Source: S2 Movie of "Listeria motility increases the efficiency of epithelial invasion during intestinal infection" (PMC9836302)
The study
The authors combine imaging of bacteria in vitro and on mouse and human intestine with computer simulations, to ask what role bacterial motility plays in early infection.

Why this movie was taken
It is part of the basic in vitro description of bacteria cultured at different temperatures. Here Listeria was cultured overnight in broth at room temperature (about 25°C) and mounted on a glass slide; a companion movie shows a 37°C culture. The text is not consistent on whether the strain is EGD or the murinized (InlA) strain. Single panel, transmitted light (caption: bright field; methods: 20x objective with a phase filter), no fluorescent marker. The bacteria are the small whitish cells. Coloured lines are tracks drawn by Imaris software, colour-coded by time (blue early, red late); they are not a stain. The larger ring-shaped features are not identified. 60 frames, about 250 ms apart, about 15 s in total. Scale bar 50 µm; clock in min:sec.msec.

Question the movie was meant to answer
Do bacteria cultured at room temperature move on the slide, and if so, how?

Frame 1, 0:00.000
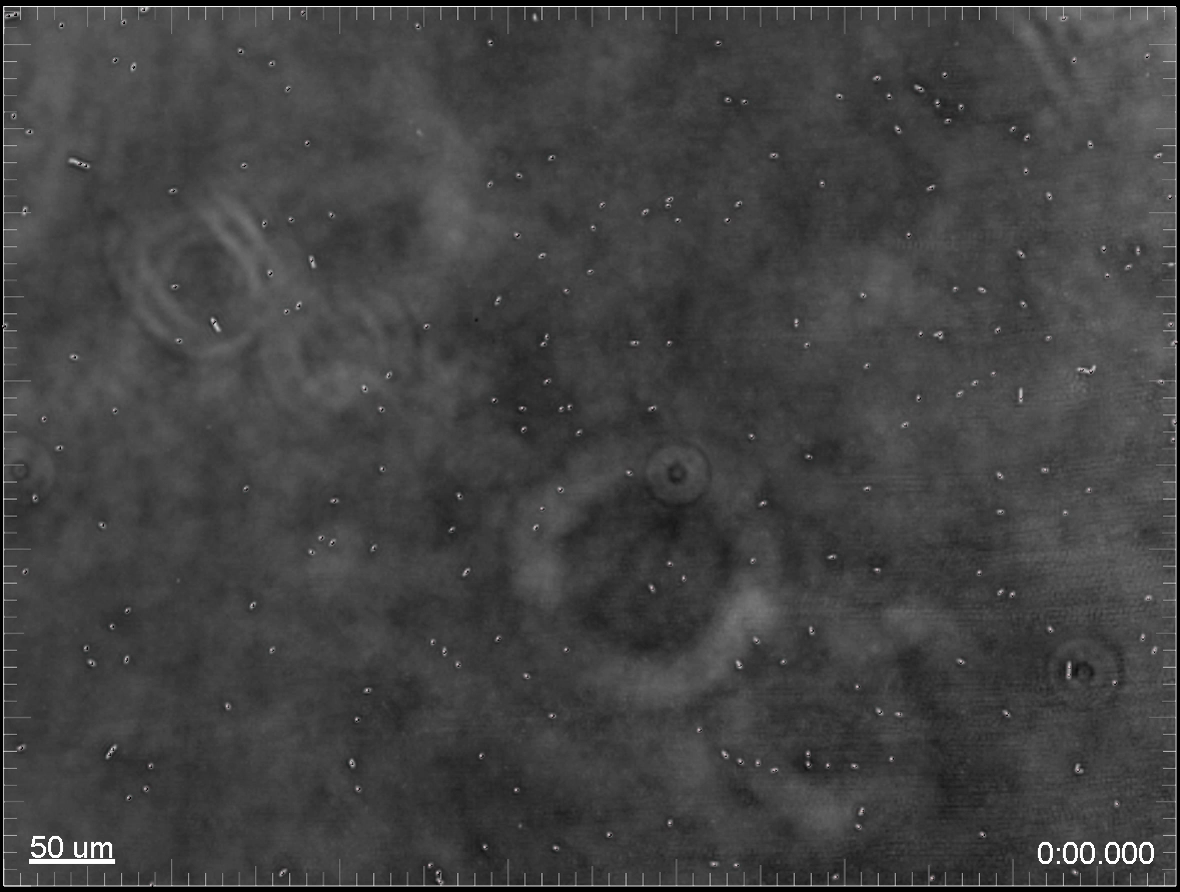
Listeria monocytogenes grown overnight in broth at about 25°C lies between slide and coverslip, about two hundred cells spread across the field. Most are single short rods, seen by their contrast in transmitted light. A few brighter bodies about 10 µm long are probably daughter cells that have not separated, or short chains. The cells are well dispersed with little clumping, so each has liquid around it in which it could swim.

In other work, Listeria swims with a few flagella spread over its body, each rotated by a membrane motor that runs on the proton gradient. Chemotaxis signalling switches rotation direction, so straight runs alternate with reorienting tumbles. Expression depends on temperature: the repressor MogR shuts off flagellar genes at 37°C in most strains, whereas in the cold the anti-repressor GmaR removes MogR and flagellin is made. This culture should therefore have been able to build flagella, though none can be resolved here.

The movie tests whether these cells propel themselves. One frame cannot show that, and no tracks have been drawn yet. Swimmers should cover many body lengths on independent headings; Brownian cells should jiggle in place, fluid flow should carry neighbours together, and cells stuck to the glass should stay put.

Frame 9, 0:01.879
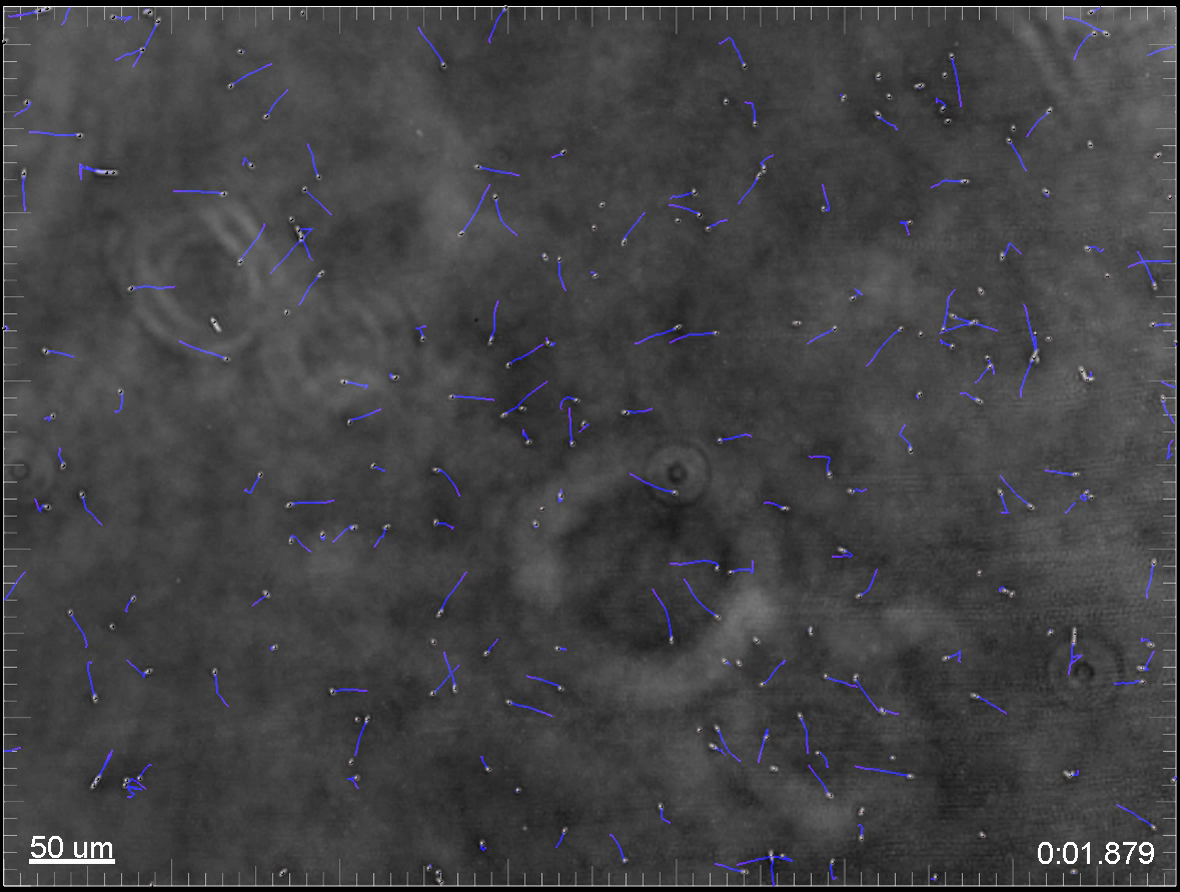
About two-thirds of these room-temperature Listeria are swimming. In under two seconds the middle cell of the population has moved about 11 µm and the fastest tenth 27-34 µm (about 15 µm/s or more), whereas Brownian motion would carry a cell this size only a couple of micrometres. Neighbours head in different, even opposite directions and their paths cross, so flow is not carrying them. This self-propulsion fits rotating flagella built during growth in the cool, although neither filaments nor motors are visible.

Many paths are nearly straight. Others hook sharply, such as one beside the large ring that turns through about a right angle. These are probably runs interrupted by tumbles, when motor reversal disrupts the flagellar bundle; gentler curves could come from rotational diffusion or from drag near the glass.

Most of the longer, probably undivided bodies also travel, about 20-24 µm each, so being joined does not abolish propulsion. About a quarter of the cells move less than 2 µm, including one elongated body and one small bent cluster. They may be stuck to the glass or lack working flagella.

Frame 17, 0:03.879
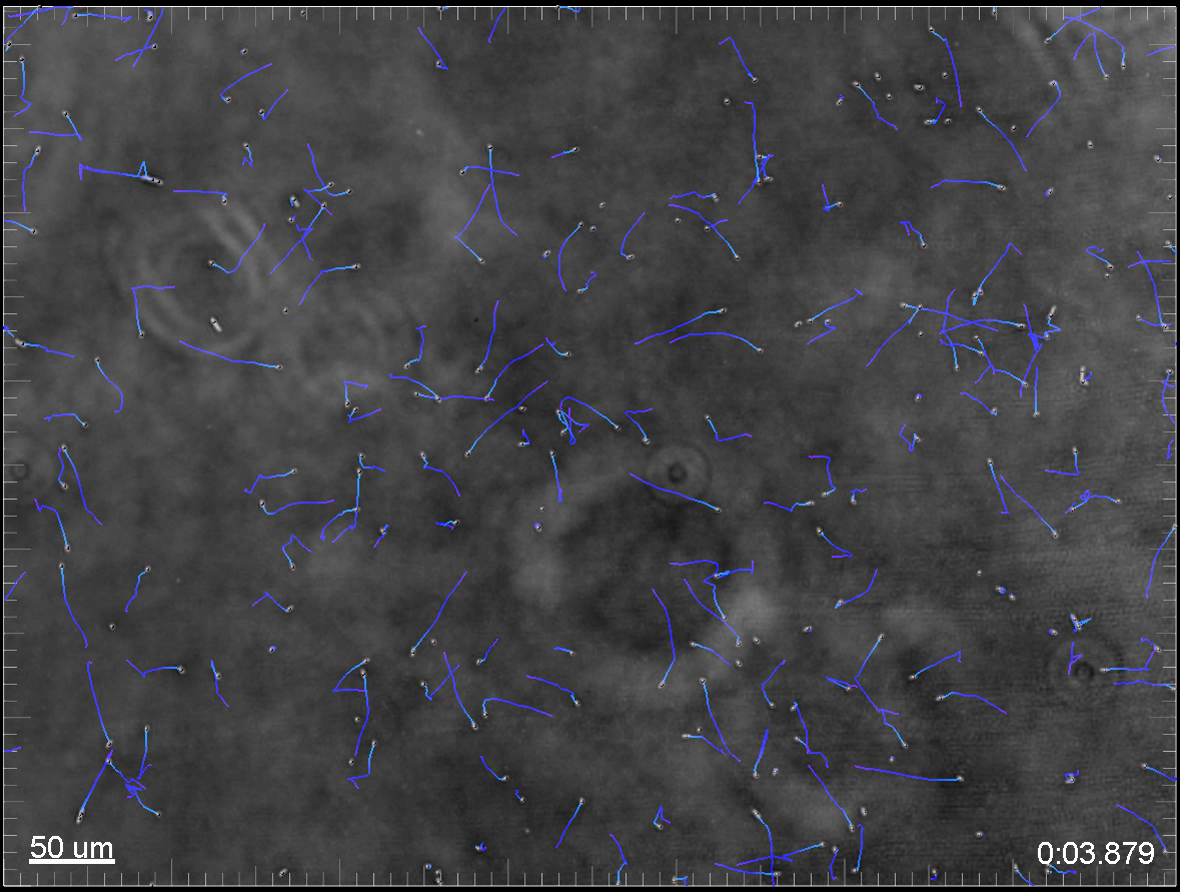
The room-temperature Listeria keep swimming at an undiminished pace, and with nearly 4 s of path they now look like random walkers. A few hold one heading throughout: one rod crossing the top of the large ring has run almost straight for nearly 60 µm. Many others ran, then broke off at a sharp angle, such as the cell beside the upper-left ring that turned roughly 90° and swam on. This supports the run-and-tumble reading, though whether each turn is a motor reversal remains a guess; samples 250 ms apart can miss the tumble itself, and track-linking errors may create some corners where paths cross.

One elongated body travelled another 25 µm or so. Another, near the small ring at the right edge, went on about 10 µm along its long axis, stopped at about 0:03.4 and began to slip backward without turning its body round. That looks like a reversal rather than a tumble, probably because so long a body is hard to swing round.

The immobile rods noted earlier stay in place while neighbours swim past, so they are probably held to the glass. The small bent cluster has turned about itself without travelling.

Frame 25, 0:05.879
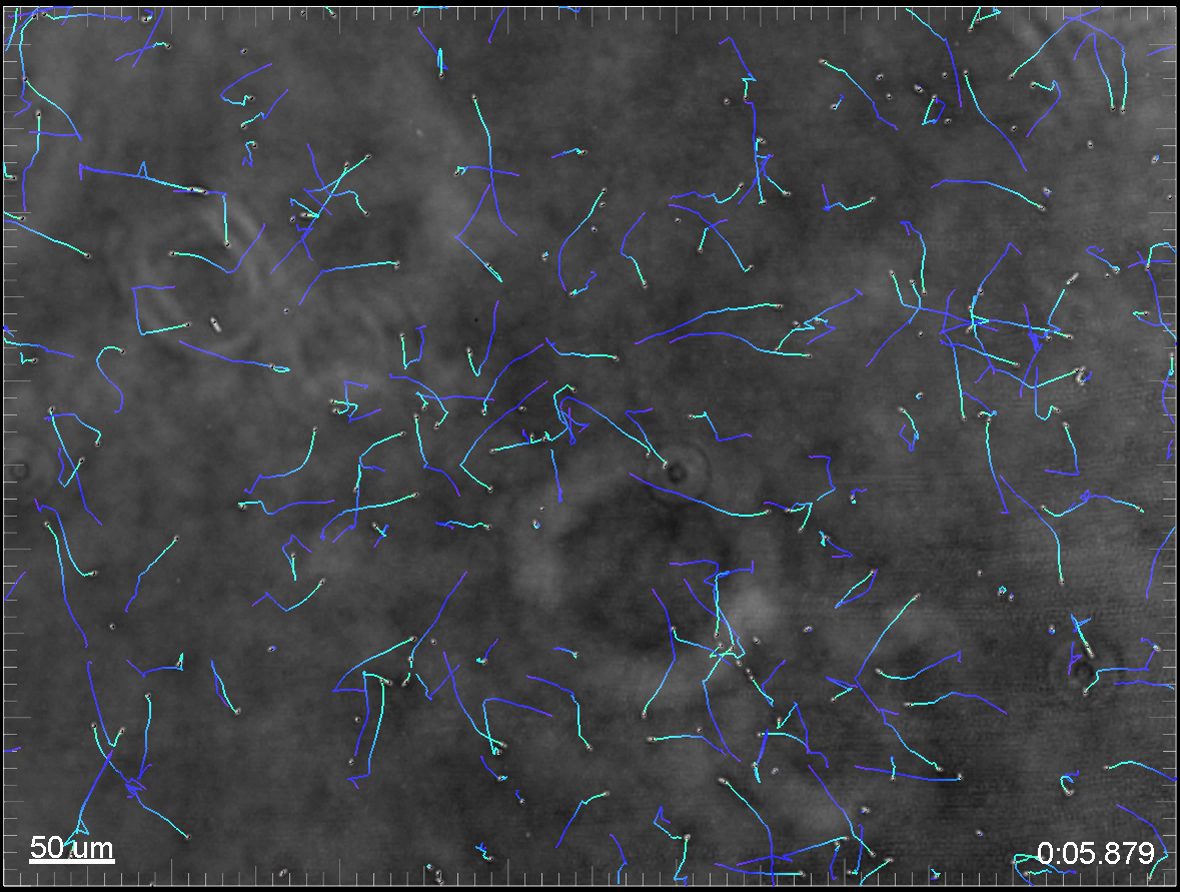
The Listeria keep swimming, a typical swimmer at about 11 µm/s and the fastest tenth at about 16 µm/s, while heading is repeatedly reset. The cell beside the upper-left ring noted for its right-angle turn has made a second one. Its three legs of about 25 µm bring it back to about 25 µm from where it began. Another rod, after a nearly straight run of over 4 s, turned sharply just above the large ring and set off again within a few hundred milliseconds. Such brief pauses fit tumbles better than rotational diffusion, which would bend a path gradually. About one swimmer in six pauses longer, barely moving for a second. Headings remain scattered; the swimmers share only a slight bias of about 2 µm/s, which slow drift of the liquid could cause, so this is probably undirected exploration.

The elongated body near the right-hand small ring has backed about 20 µm along its own axis, so its reversal became a full run. In other work, E. coli grown to about 10 µm change from run-and-tumble to run-and-stop or reverse, because a long body resists turning (PMC5435708). Another in the upper left travelled nearly 30 µm. The long body beside the upper-left ring remains still, and the bent cluster only pivots.

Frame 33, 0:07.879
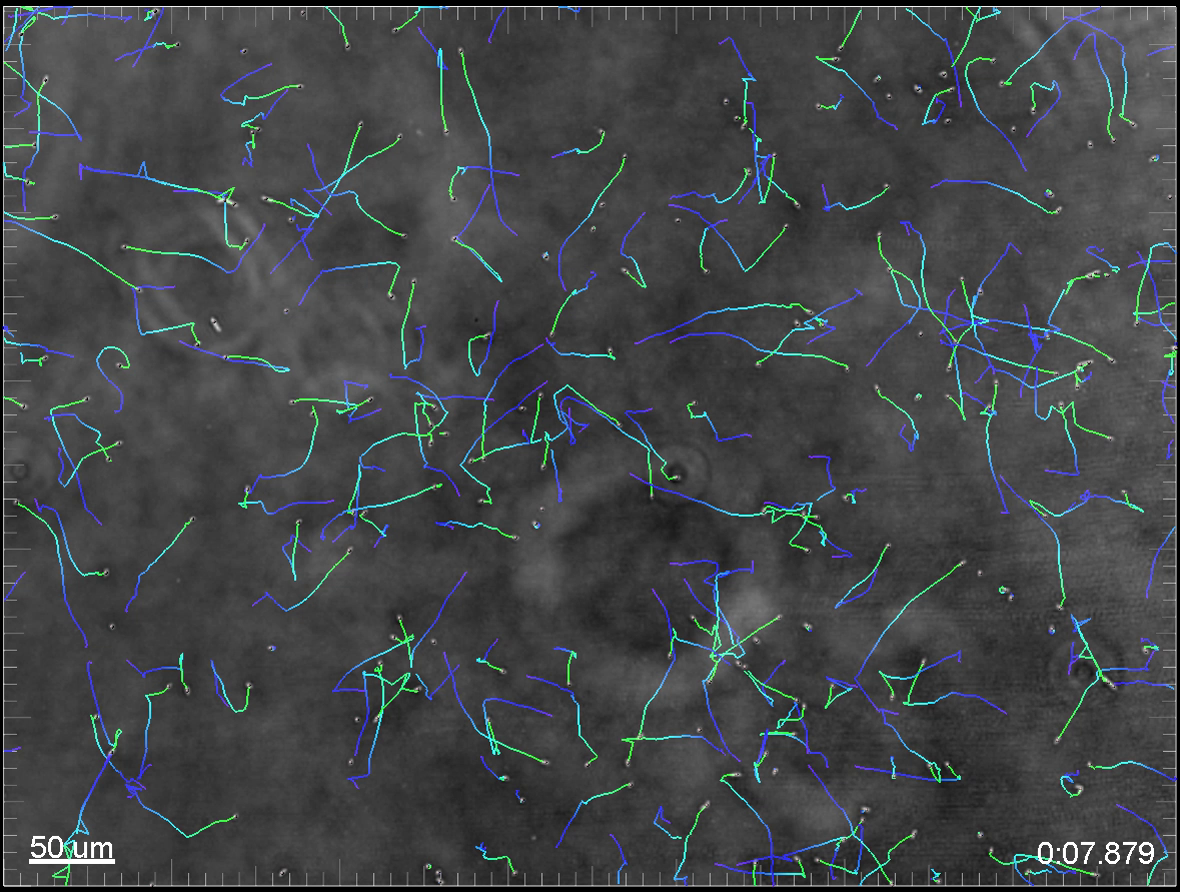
At nearly 8 s the Listeria show no sign of slowing, so their motors are still powered, and individual swimmers now differ clearly in how long they hold a heading. A rod crossing toward the upper-left ring added about 35 µm in 2 s (about 17 µm/s), making a nearly straight path of some 90 µm. Others turn so often that they mostly re-explore the same patch, as in the tangle right of the large ring, although tracks of neighbours may be swapped there. Unequal chemotaxis signalling could set different tumble rates, but that is a guess.

Not every turn looks like a tumble: a cell at the left has curled smoothly through a tight U, perhaps from drag against the glass, which makes other flagellated bacteria circle. Such circling usually keeps one handedness, yet swimmers here bend equally often either way, so the glass does not steer the population as a whole.

The elongated body at the right-hand small ring swam about 20 µm further, roughly along its long axis, so it propels itself effectively. The long body near the upper-left ring remains still.

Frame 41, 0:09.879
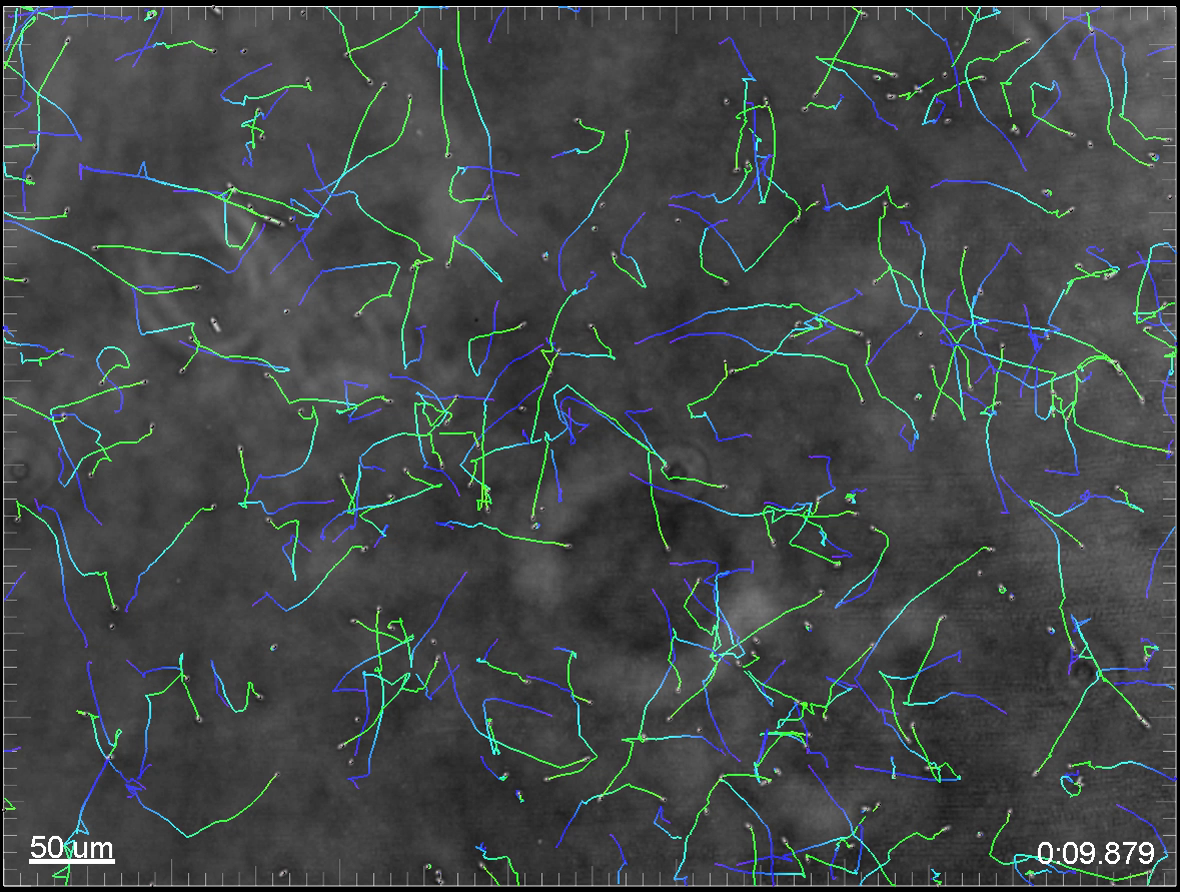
The Listeria go on exploring as random walkers, and at nearly 10 s their speed still shows no decline, so the flagellar motors are presumably still energised. The rod noted for its roughly 90 µm straight path bent by about 35° near the upper-left ring, then covered another 35 µm or so at an unchanged 17 µm/s. In this cell, at least, steering seems largely separate from propulsion.

The bent cluster in the upper right, which had only pivoted until now, straightened somewhat and swam about 20 µm along a smooth arc. It is therefore probably a short chain of living, flagellated cells that was briefly caught, rather than a fixed clump. The elongated body near the upper-left ring swam about 30 µm, and the one at the right-hand small ring about 25 µm, both as fast as quick single rods. A third, in the upper right, stopped and began to move back with little rotation of its body, as the right-hand one did earlier.

Left of the large ring, a cell zigzags over several micrometres, perhaps from repeated tumbling or glass contact. A near-reversal below the large ring occurs where two paths meet, so swapped tracks could explain it. The long body beside the upper-left ring has not moved.

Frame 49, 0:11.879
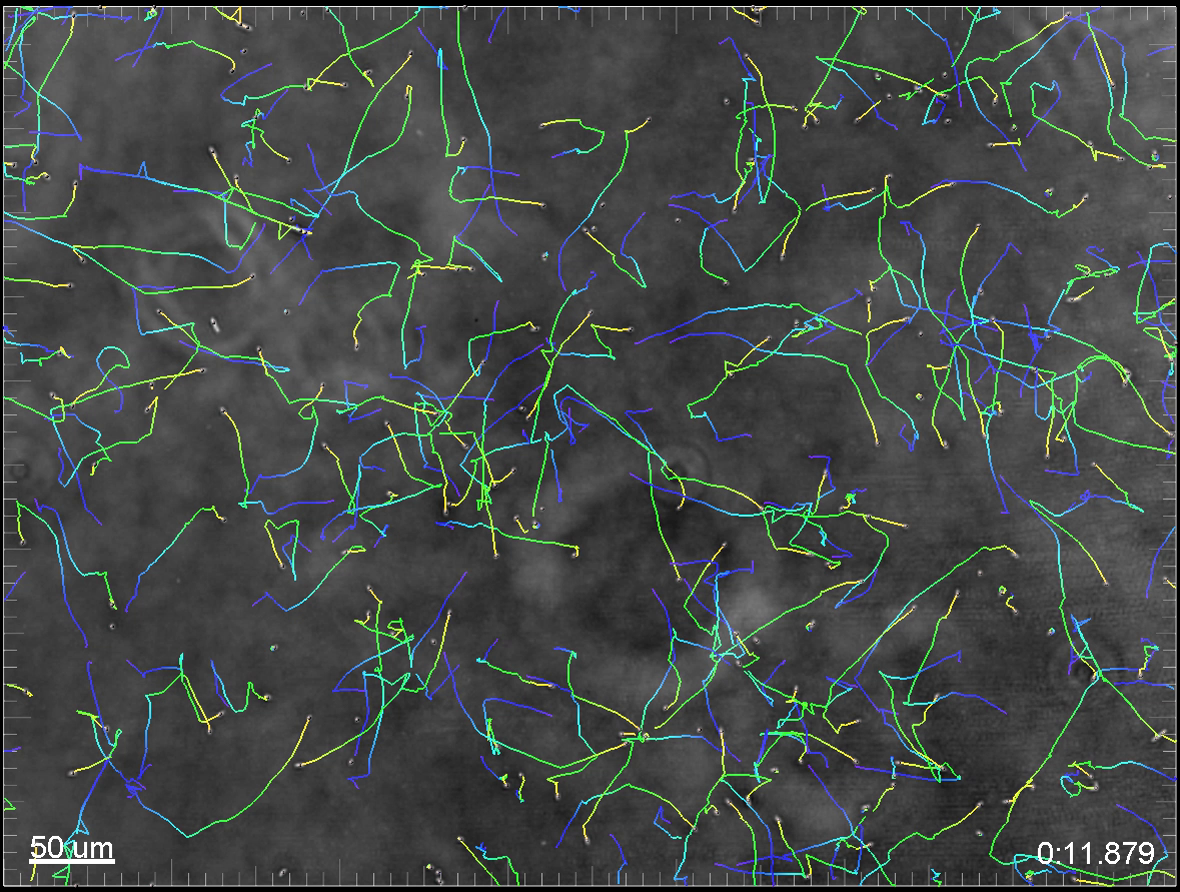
Most Listeria keep running and turning at full speed, and those that halt do so one at a time. The rod that bent near the upper-left ring held its new heading for another 30-35 µm, still about 16 µm/s, and a cell in the lower left ran nearly 40 µm almost straight. By contrast, a rod that had made a long diagonal run in the left of the field, and another just left of the large ring, each advanced only about 10 µm. About one swimmer in six pauses for a second or more, much as before, so a general loss of energy is unlikely. These cells may have touched the glass, be caught in prolonged tumbling, or be swimming partly along the depth axis, which a flat view hides.

The zigzagging cell left of the large ring probably resumed a run of about 25 µm, so such arrests can be temporary. The elongated body near the upper-left ring ran on at about 13 µm/s until about 0:11.1, then stopped abruptly beside a motionless rod with its front bent, as if caught. The one at the right edge ended a long run by swinging its axis across its path within about half a second, so long bodies can also turn sharply. The upper-right one backed about 20 µm. The bent chain is held again, and the long still body has not moved.

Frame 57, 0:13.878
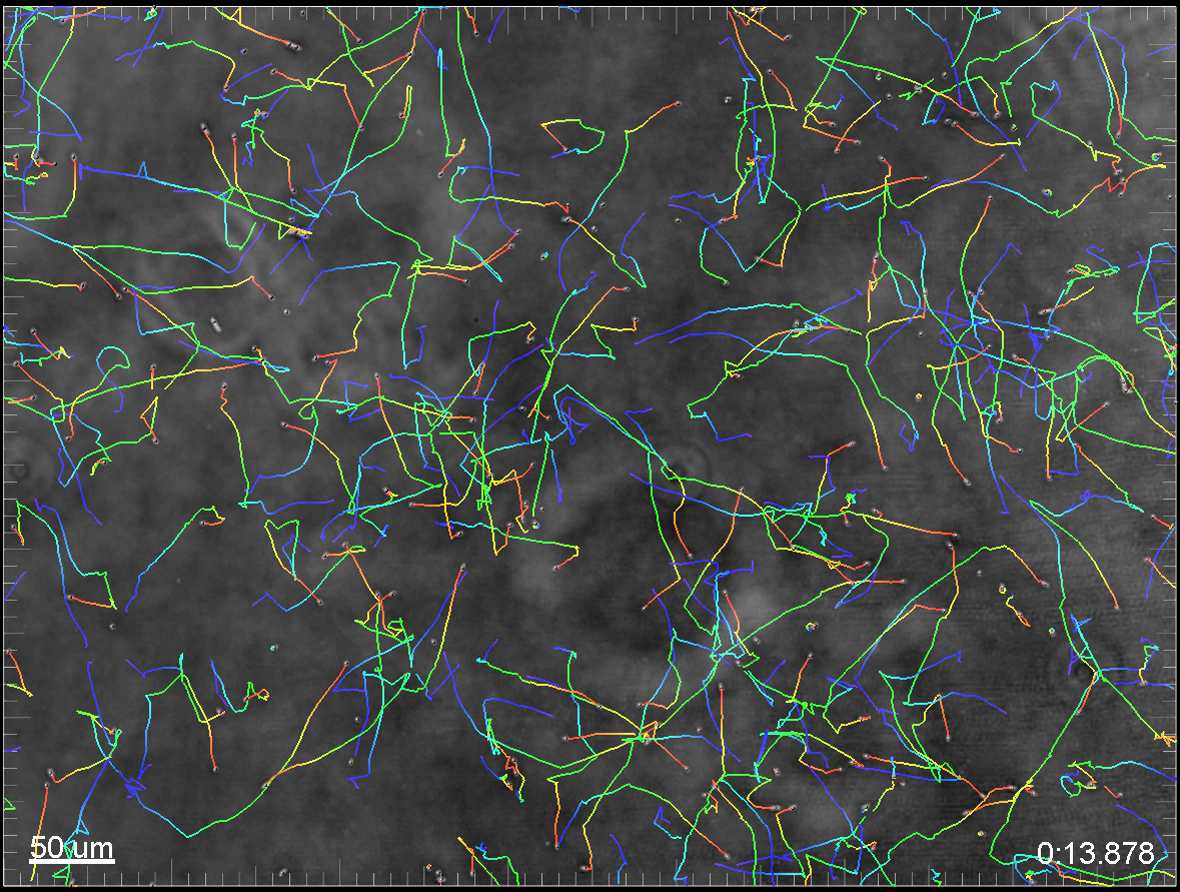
Most Listeria are still swimming at close to 14 s with no loss of speed, while individual cells slip in and out of arrest. The lower-left rod held its nearly straight run for another 35-40 µm (about 18 µm/s), and one inside the right half of the large ring ran about 35 µm.

The elongated body near the upper-left ring has stalled: it now only pivots and shifts back and forth over a few micrometres. It may be catching on the glass or on the motionless rod beside it, or its flagella may be working against each other. Its length alone is unlikely to be the cause, because another elongated body near the top swam about 30 µm. A cell in the upper right zigzags locally, probably tumbling repeatedly. The long still body has not moved.

Swimmers lose half their directional memory in about two seconds, and over several seconds their spread corresponds to roughly 100 µm²/s. Brownian diffusion of a cell this size would give about 0.3-0.4 µm²/s, so swimming spreads these cells hundreds of times faster, which would raise their chance of meeting a surface.

